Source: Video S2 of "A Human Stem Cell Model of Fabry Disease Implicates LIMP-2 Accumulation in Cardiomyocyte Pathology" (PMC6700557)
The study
Fabry disease is a lysosomal storage disorder caused by mutations in GLA, which encodes the enzyme alpha-galactosidase A. The authors make heart muscle cells (cardiomyocytes) from human pluripotent stem cells, with and without GLA mutations, and compare their function, their proteins and the proteins they release.

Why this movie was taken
It belongs to a test of what extra LIMP-2, a lysosomal membrane protein, does to otherwise wild-type cardiomyocytes. The cells were purified on a magnetic column, transduced at day 14 of differentiation with a lentivirus carrying SCARB2 (the gene for LIMP-2), selected with puromycin and kept as a monolayer. One field of living cells is seen by transmitted light, with no fluorescent marker; the yellowish tint is not a reporter. It is a single panel, with no control cells alongside. The exact cell line, age at filming, frame interval and scale are not given, and no clock or scale bar is printed.

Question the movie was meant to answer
What do living cardiomyocytes look like, in their shape and inside the cell, when LIMP-2 is overexpressed?

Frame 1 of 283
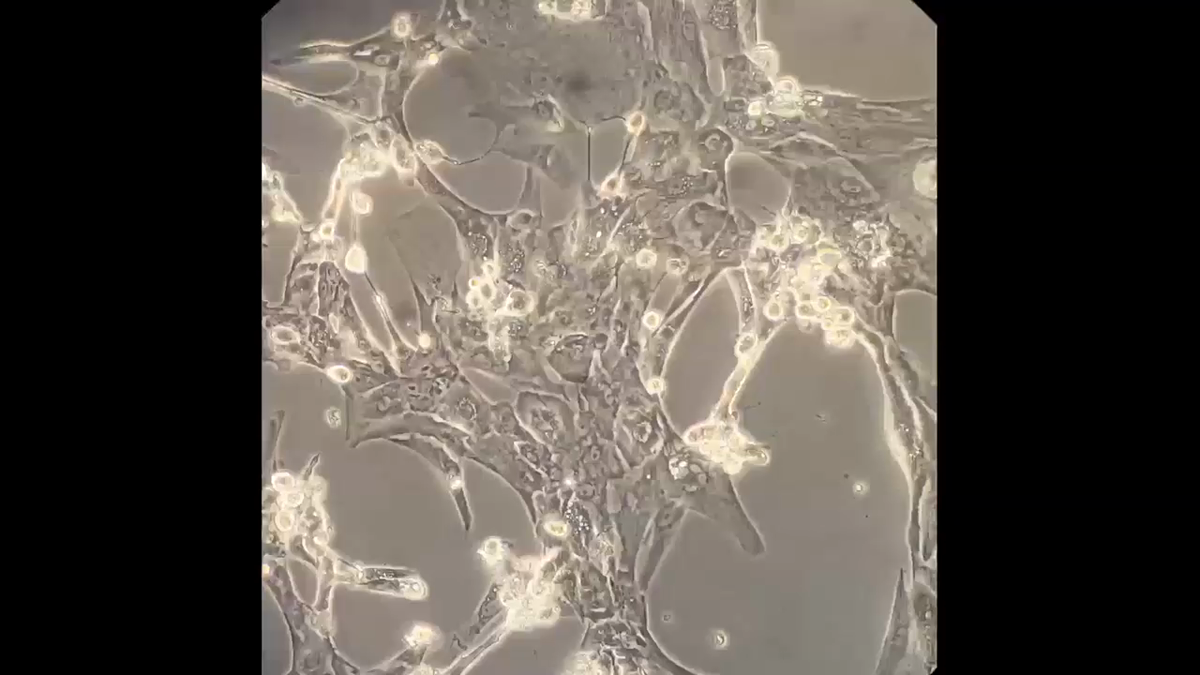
These are human stem cell-derived cardiomyocytes, which normally contract spontaneously: calcium entering during each action potential triggers release from the sarcoplasmic reticulum, sarcomeres shorten, and gap junctions pass excitation to neighbours. Their lysosomes degrade and recycle worn material, and LIMP-2, a protein of the lysosomal membrane, also carries the enzyme beta-glucocerebrosidase there. The experiment asks whether excess LIMP-2 alone disturbs otherwise wild-type cells; in other cell types, overexpressing it swells endosomes and lysosomes into large vacuoles.

Here the cells form an incomplete network rather than a closed sheet. Flat, spread cells join in a central mass, and elongated cells or cords bridge cell-free gaps, their smooth, inward-curving edges suggesting that the network is under tension. Several cells hold clusters of refractile granules or vesicles, as in the lower central mass and beside the rounded cells near the large gap. These could be swollen lysosomes, but lipid droplets or degenerating cytoplasm would look similar without a marker. Clumps of rounded, phase-bright cells sit on the network; they are probably detaching or dying, perhaps from puromycin, transduction or replating as much as from LIMP-2. A still frame cannot show beating, and without control cells the sparse layer cannot be blamed on LIMP-2.

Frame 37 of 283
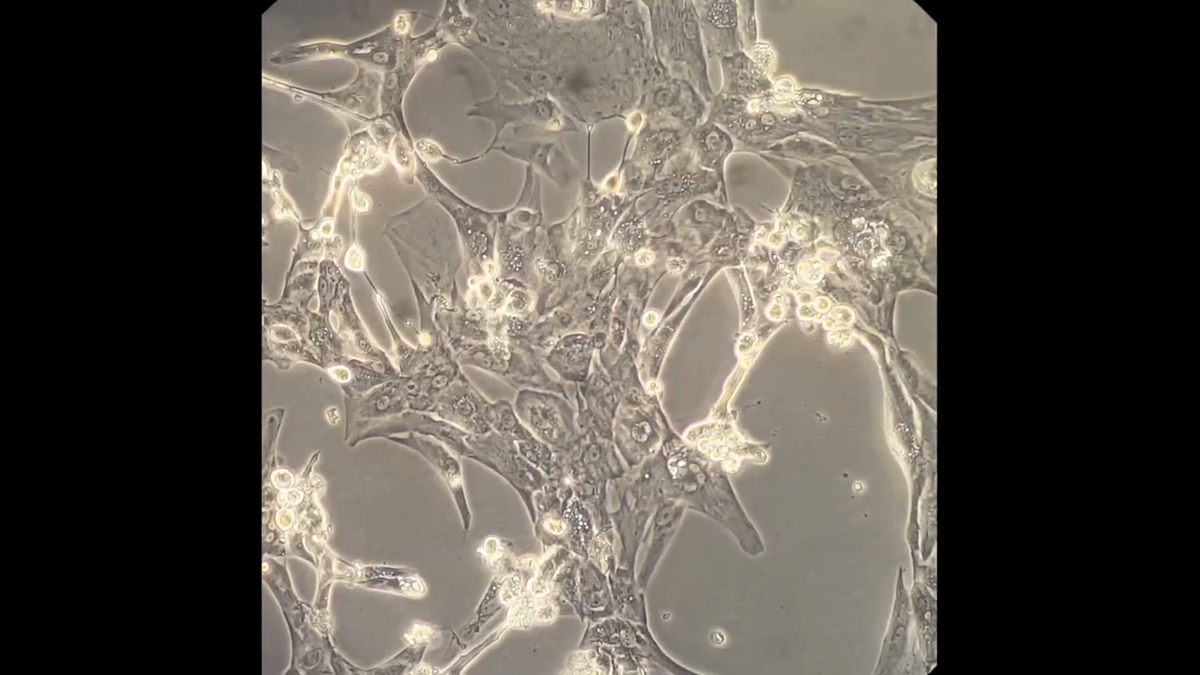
The cells are already beating: the recording opens during a contraction, which reaches its fullest shortening within the first few frames and has relaxed by about frame 25. The small rounded cell on the cord left of the large gap and the rounded clump above that gap are held displaced, then slide back to resting positions that they keep to the current frame, while debris in the gaps does not share the recoil. This fits calcium being pumped back into the sarcoplasmic reticulum, cross-bridges detaching and stretched cords recoiling. The architecture is unchanged, with cords bridging the same gaps and rounded cells attached.

The sharper image now resolves the cell interiors, so the apparent gain in granules is not new vesicle formation. Many flat, attached cells show distinct nuclei with refractile granules gathered around them, as in the upper centre and lower central mass. The spread cell beside the clump at the large gap's edge holds several much larger, clear vacuoles. Their presence in spread cells makes general cytoplasmic degeneration a weaker explanation than I suggested earlier. Lysosomes often cluster near the nucleus because dynein carries them inward along microtubules, so a swollen endolysosomal compartment is plausible under excess LIMP-2. Lipid droplets remain possible for the small granules, and without a marker or control cells neither their identity nor cause is settled.

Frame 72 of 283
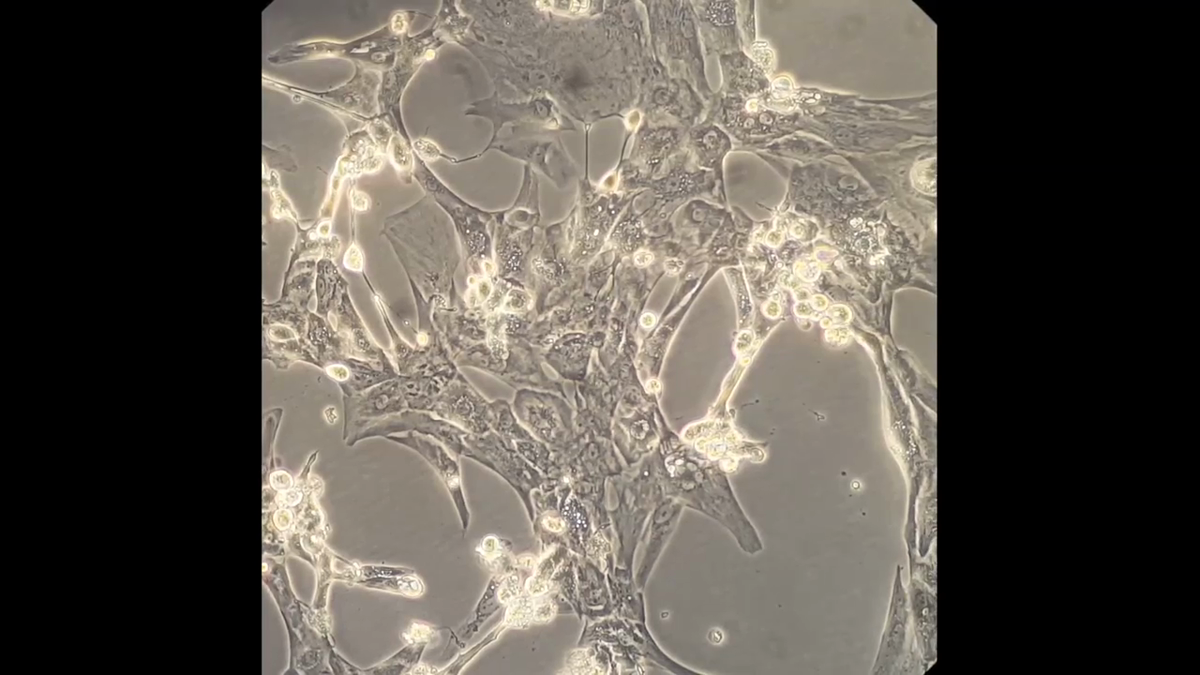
The layer contracts again, and the beat is shared by most of the network. After rest since about frame 25, cells in many parts of the layer begin to move at about frames 57-58, within a frame or two of one another, and reach near-full shortening about five frames later. The small rounded cell left of the large gap is pulled up and toward that gap by roughly a quarter of its diameter, the rounded clump above the gap moves toward the central mass, and tissue at the far left shifts too. Gap debris and the free tip of the vacuole-bearing cell hardly move. Such abrupt, repeated shortening fits a calcium transient engaging sarcomeres. The near-simultaneous start would fit excitation passed through gap junctions, but a pull along the cords could look the same at this frame spacing. At frame 72 the tissue is still contracted and only starting to relax.

The architecture otherwise holds: no cord breaks and no clump detaches. The large vacuoles draw a few per cent closer together without merging, so the beat deforms the cell around them. Cells with abundant vesicles therefore lie in, and are deformed by, a beating layer, while the vesicles' identity and any LIMP-2 effect stay unresolved.

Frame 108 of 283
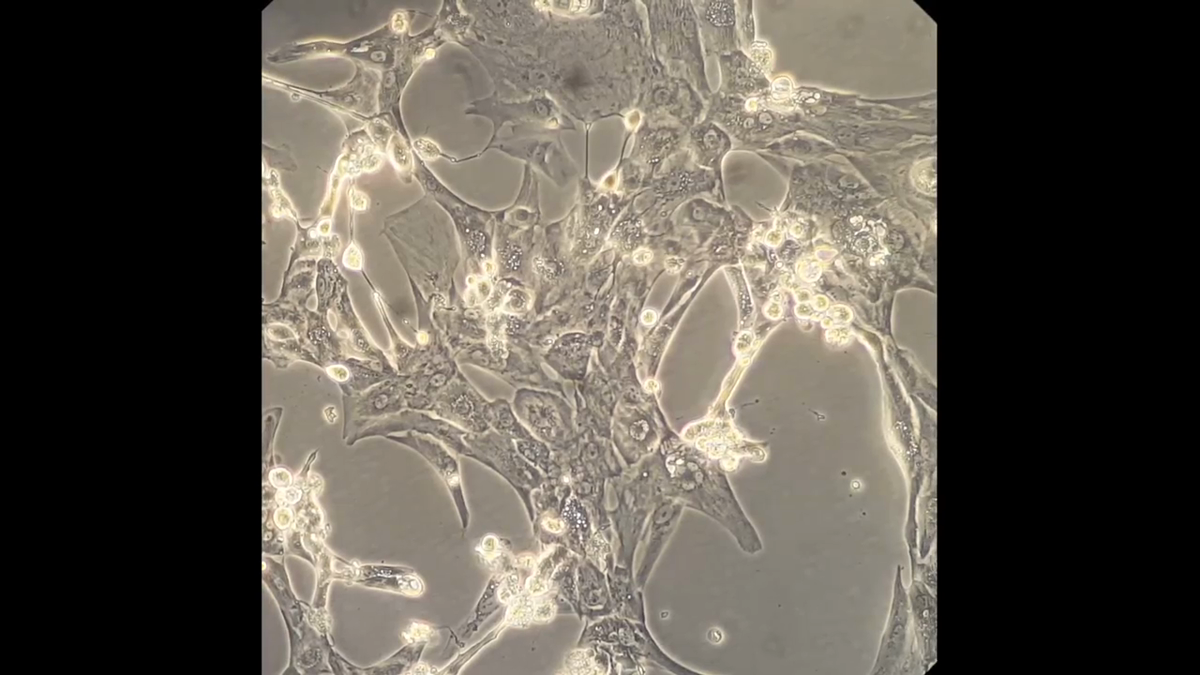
The network relaxes and then rests, completing the contraction seen in the last note. Between frames 73 and about 85 the small rounded cell on the cord left of the large gap slips back, the rounded cells of the upper clump return to their spacing, and the vacuoles of the spread cell open up. Free debris in the gap does not share this recoil, so it is not drift of the whole field. Return takes several times longer than the abrupt shortening did, as expected when it depends on calcium removal, cross-bridge detachment and elastic recoil of the cords. The vacuole-bearing cell was first drawn toward the clump above it and then slightly back toward the central mass, which suggests that neighbours pull on it at different times. The layer then stays still to frame 108, a clear resting phase.

The vacuoles regain their spacing without obvious loss or merging, which supports cell deformation as the cause of the earlier crowding. The perinuclear granules persist, and their identity and any link to LIMP-2 remain unresolved.

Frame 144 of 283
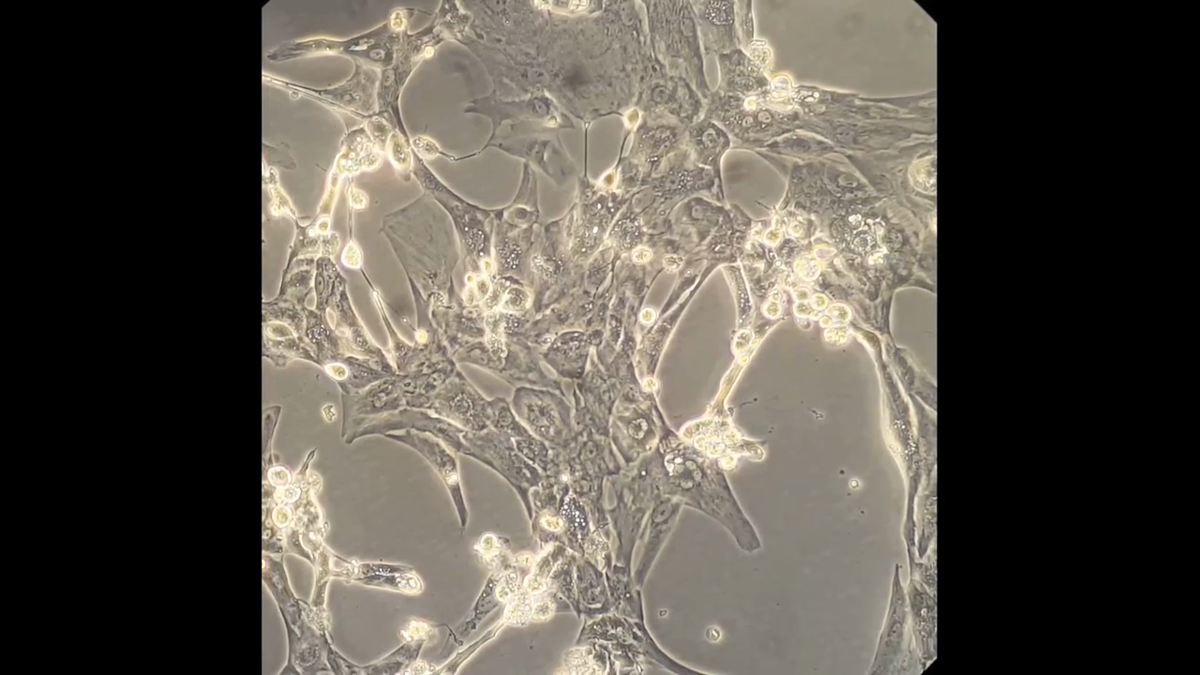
The layer completes another full contraction-relaxation cycle, so beating is now clearly repetitive. Shortening starts abruptly at about frame 115, is held until the early 130s, and is nearly gone by 144. The same cells move along the same paths as before: the small rounded cell left of the large gap is pulled up and toward the gap, the rounded clump moves toward the central mass, and tissue at the far left shifts as well, all without the debris. This onset follows the previous one by about 57 frames. If frames are evenly spaced, that suggests pacemaker-like automaticity rather than random twitching, although one interval cannot establish a rhythm. The repeated return to one geometry argues against migration or contracture.

The large vacuoles pack closer and reopen with this beat, and the vesicles stay within the same cells, with no visible fusion or release. The spread cell beside the upper clump holds bright, refractile bodies around its nucleus, unlike the clear vacuoles in the cell at the gap's edge. These may be different compartments, perhaps lipid-rich bodies and fluid-filled endolysosomes, though phase contrast cannot identify either.

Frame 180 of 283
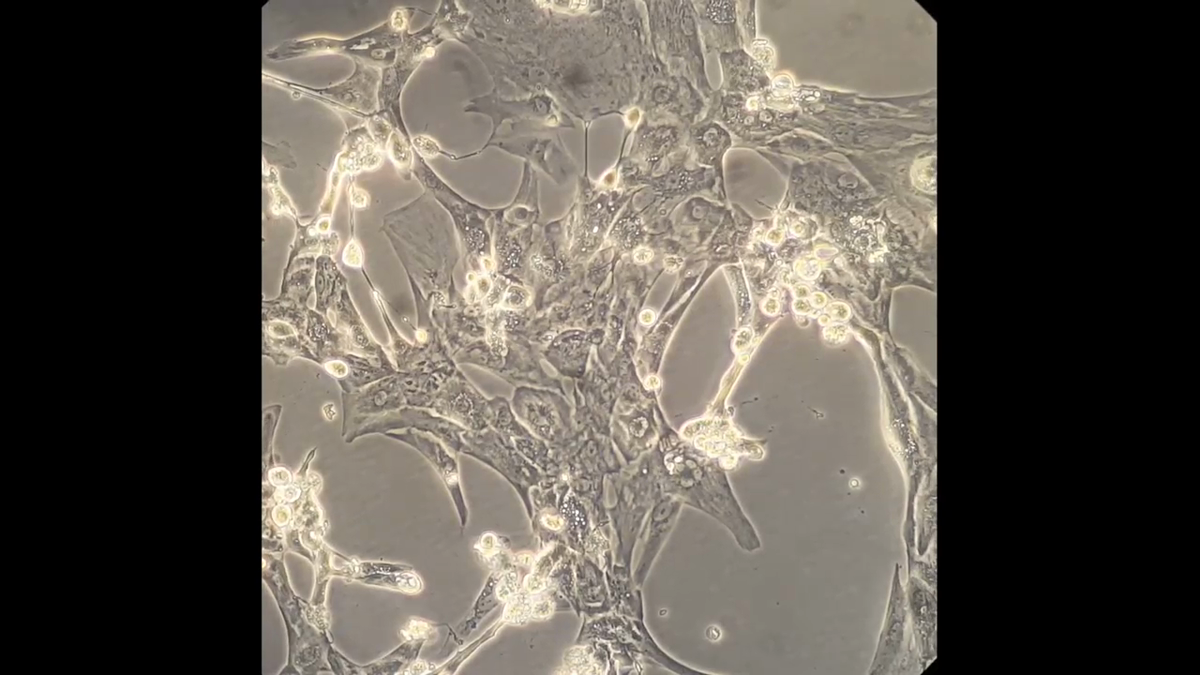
The network contracts again, about 56 frames after the previous onset, so successive beats are so far nearly evenly spaced. Attached cells stay at rest until about frame 170. Then the small rounded cell on the cord left of the large gap slips up and toward that gap with the neighbouring tissue, while the rounded clump across the cord moves the opposite way. The cell between them crowds its large vacuoles together, yet its free tip stays anchored. Loose debris in the gap does not move, so this is local deformation rather than drift. The abrupt onset after quiet marks a beat, in which a calcium transient lets cross-bridges shorten the sarcomeres and passive cords and clumps are pulled along. Tissue at the far left shifts at nearly the same time, so the beat spans the network. The layer is still shortened at the current frame, and without a known frame interval the spacing cannot be turned into beats per minute.

The vacuoles have crowded before and reopened, so the change in their packing again looks mechanical, not like fusion. Whatever these compartments are, they have not abolished contraction nearby, though a LIMP-2 effect on its strength cannot be judged without controls.

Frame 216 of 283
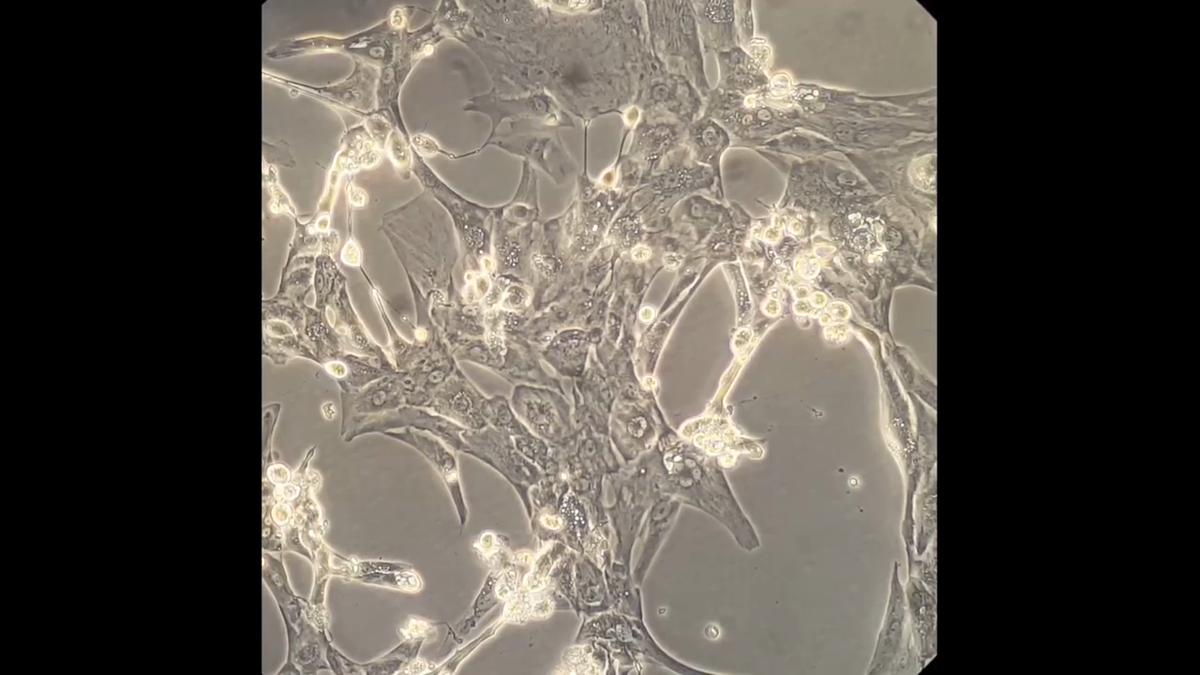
The contraction reverses, completing another cycle of a regularly beating layer. Between frame 181 and about 197 the small rounded cell on the cord left of the large gap slips back away from the gap, and the large vacuoles of the spread cell move apart again. The loose debris does not share this recoil, so it is local. The layer then stays nearly still to frame 216. The return, slower than the abrupt shortening, probably reflects falling cytosolic calcium, cross-bridge detachment and elastic recoil of the cords. Each beat so far has shortened fast, held for some frames, relaxed more slowly and been followed by a rest of similar length to the movement itself. That pattern fits organised automaticity, although the unknown frame interval still prevents a rate.

The vacuoles again reopen without clear merging or loss, and the perinuclear granules remain in place. These compartments therefore look stable through repeated mechanical deformation, whereas their identity and dependence on LIMP-2 remain open. No cord breaks and no rounded cell detaches.

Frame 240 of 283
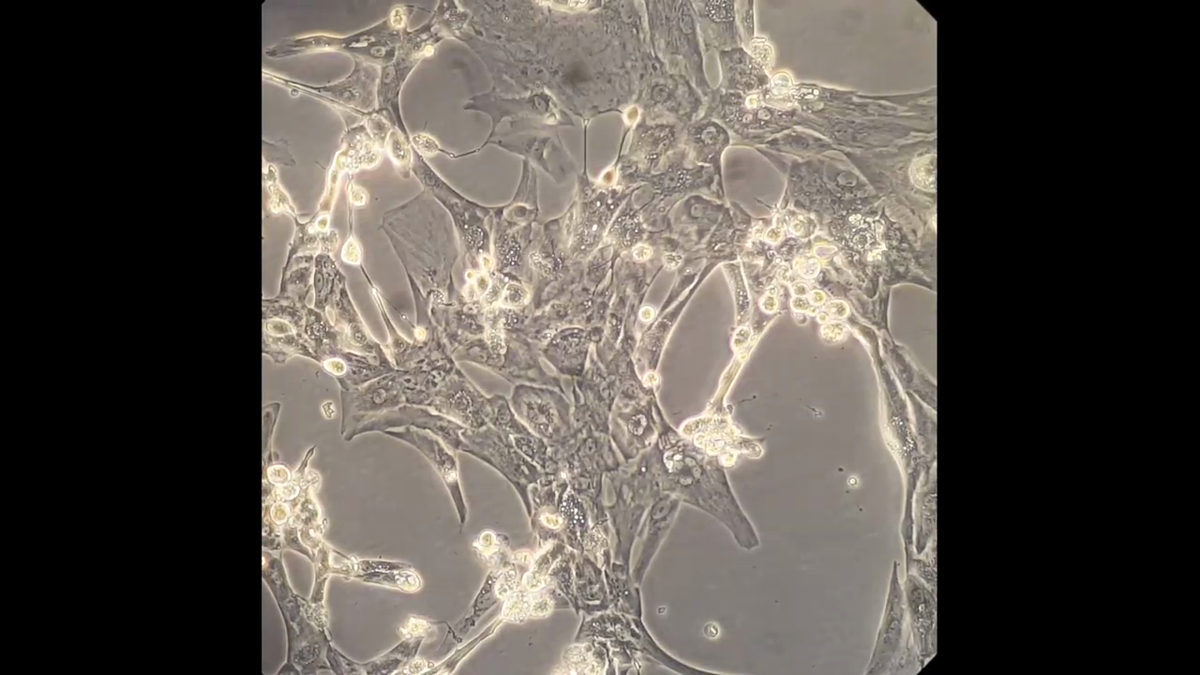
The attached cells begin another beat. The layer stays mechanically quiet until about frame 234, then shortens in the last few frames, some 64 frames after the previous onset. That pause is slightly longer than the earlier 56-57, so the rhythm is fairly regular but not fixed. The rounded clump above the large gap slips toward the central mass, the small rounded cell on the cord left of that gap is pulled up and toward it, and the large vacuoles of the spread cell pack closer. At the far left of the central mass, the bright rounded cell and the tissue edge beneath it shift too, while the nearby loose debris barely moves. The contraction therefore spans the network. Its parts start within a frame or two, too close together to order, so gap-junction conduction and a mechanical pull cannot be separated.

The repeated pattern of quiet followed by abrupt shortening favours periodic calcium-triggered contraction over slow migration. Relaxation has not yet been seen. The bright bodies beside the upper clump move with the tissue. No vesicle visibly fuses or is released, leaving LIMP-2's contribution unresolved.

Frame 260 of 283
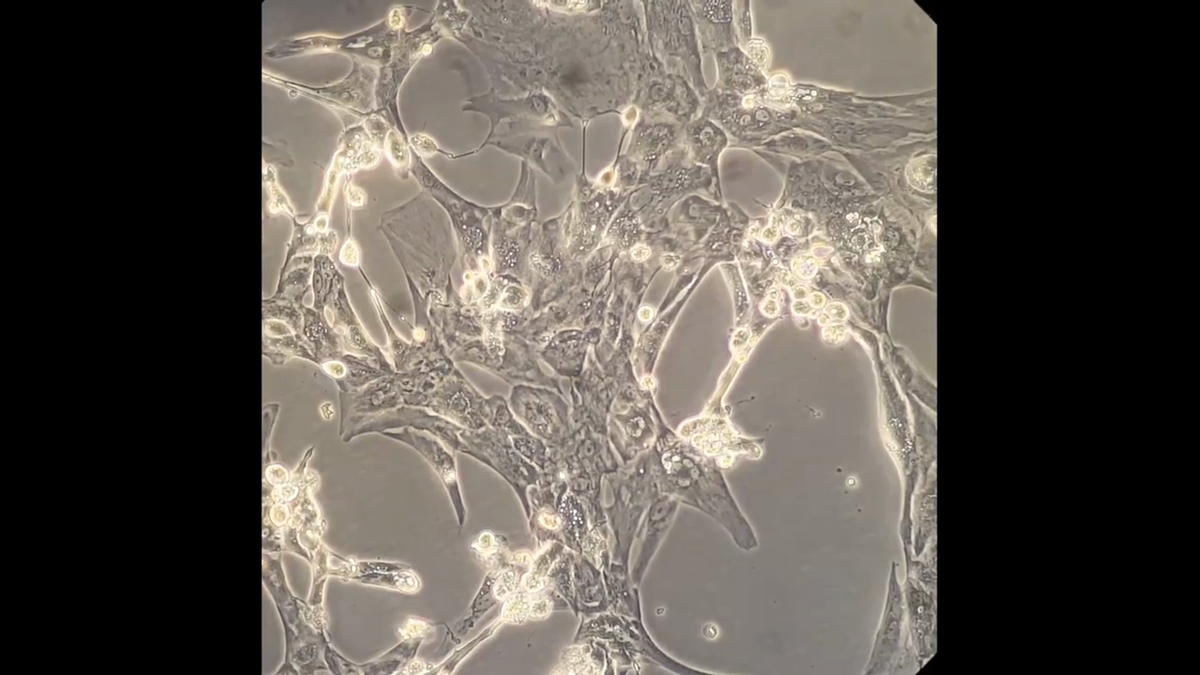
The attached cells relax, closing another contraction-relaxation cycle. Shortening is held for the first several frames and recoil then runs through most of the interval, ending only around frames 258-260. The small rounded cell on the cord left of the large gap slides back down, the large vacuoles of the spread cell beside it open up, and several rounded cells in the upper clump return to a looser spacing. The bright rounded cell at the far left of the central mass also returns relative to nearby loose debris. This confirms that the deformation reaches beyond the gap, though a passive pull through the network would look much the same as cells there contracting. A larger movement late in the interval is shared with the debris and so is drift.

Repeated recoil to nearly the same geometry fits periodic beats with elastic return, rather than migration or lasting contracture. The vacuoles again regain their spacing without visible fusion or loss. Excess LIMP-2 has therefore not abolished contraction here, if these cells express it, but any weakening or slowing cannot be judged without controls and timing.

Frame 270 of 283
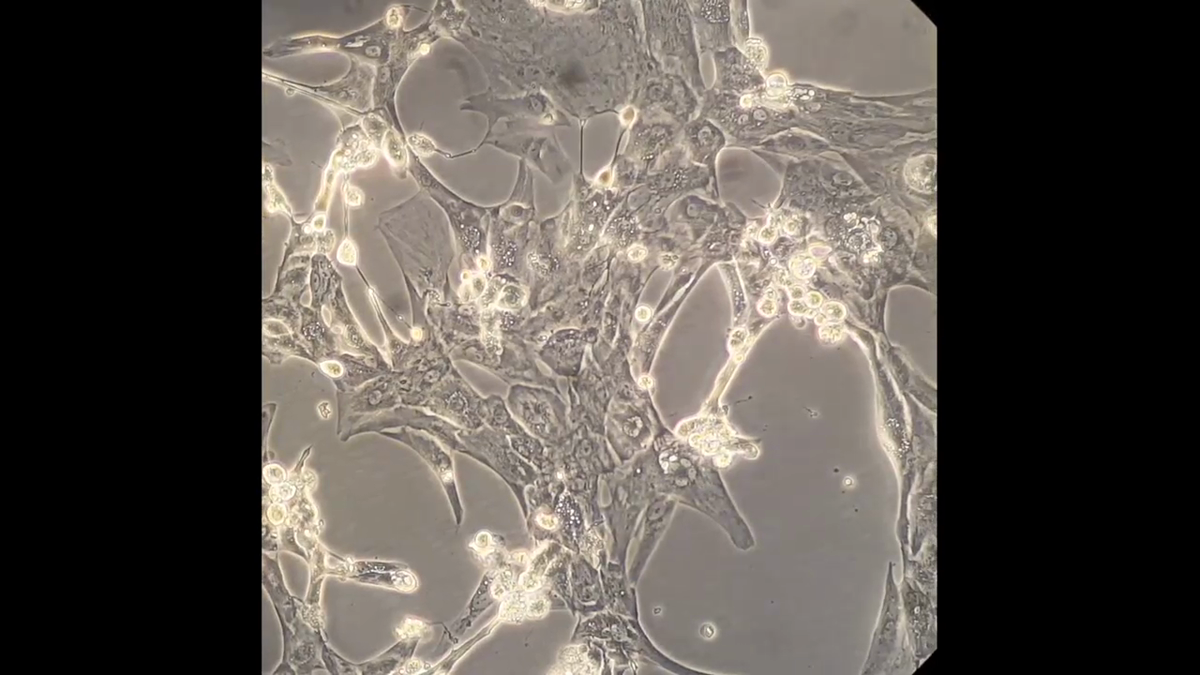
The attached cells are at rest between beats. Between frames 260 and 270 the cords, the small rounded cell left of the large gap and the upper rounded clump shift together with the loose debris, so the movement is drift. They keep almost the same spacing, with no sudden shortening or recoil. The relaxed shape reached at the end of the last beat is therefore holding, as expected if cytosolic calcium stays low and the cords remain under a steady passive tension. Earlier beats were followed by rests of about 30 frames or more, so quiet is what the rhythm predicts here. It also argues against contracture or slow migration, at least on this timescale.

The large vacuoles of the spread cell keep their resting spacing, as expected when the cell around them is not being shortened. They do not visibly merge or empty, and the granules around the nuclei persist. Nothing here clarifies what LIMP-2 contributes.

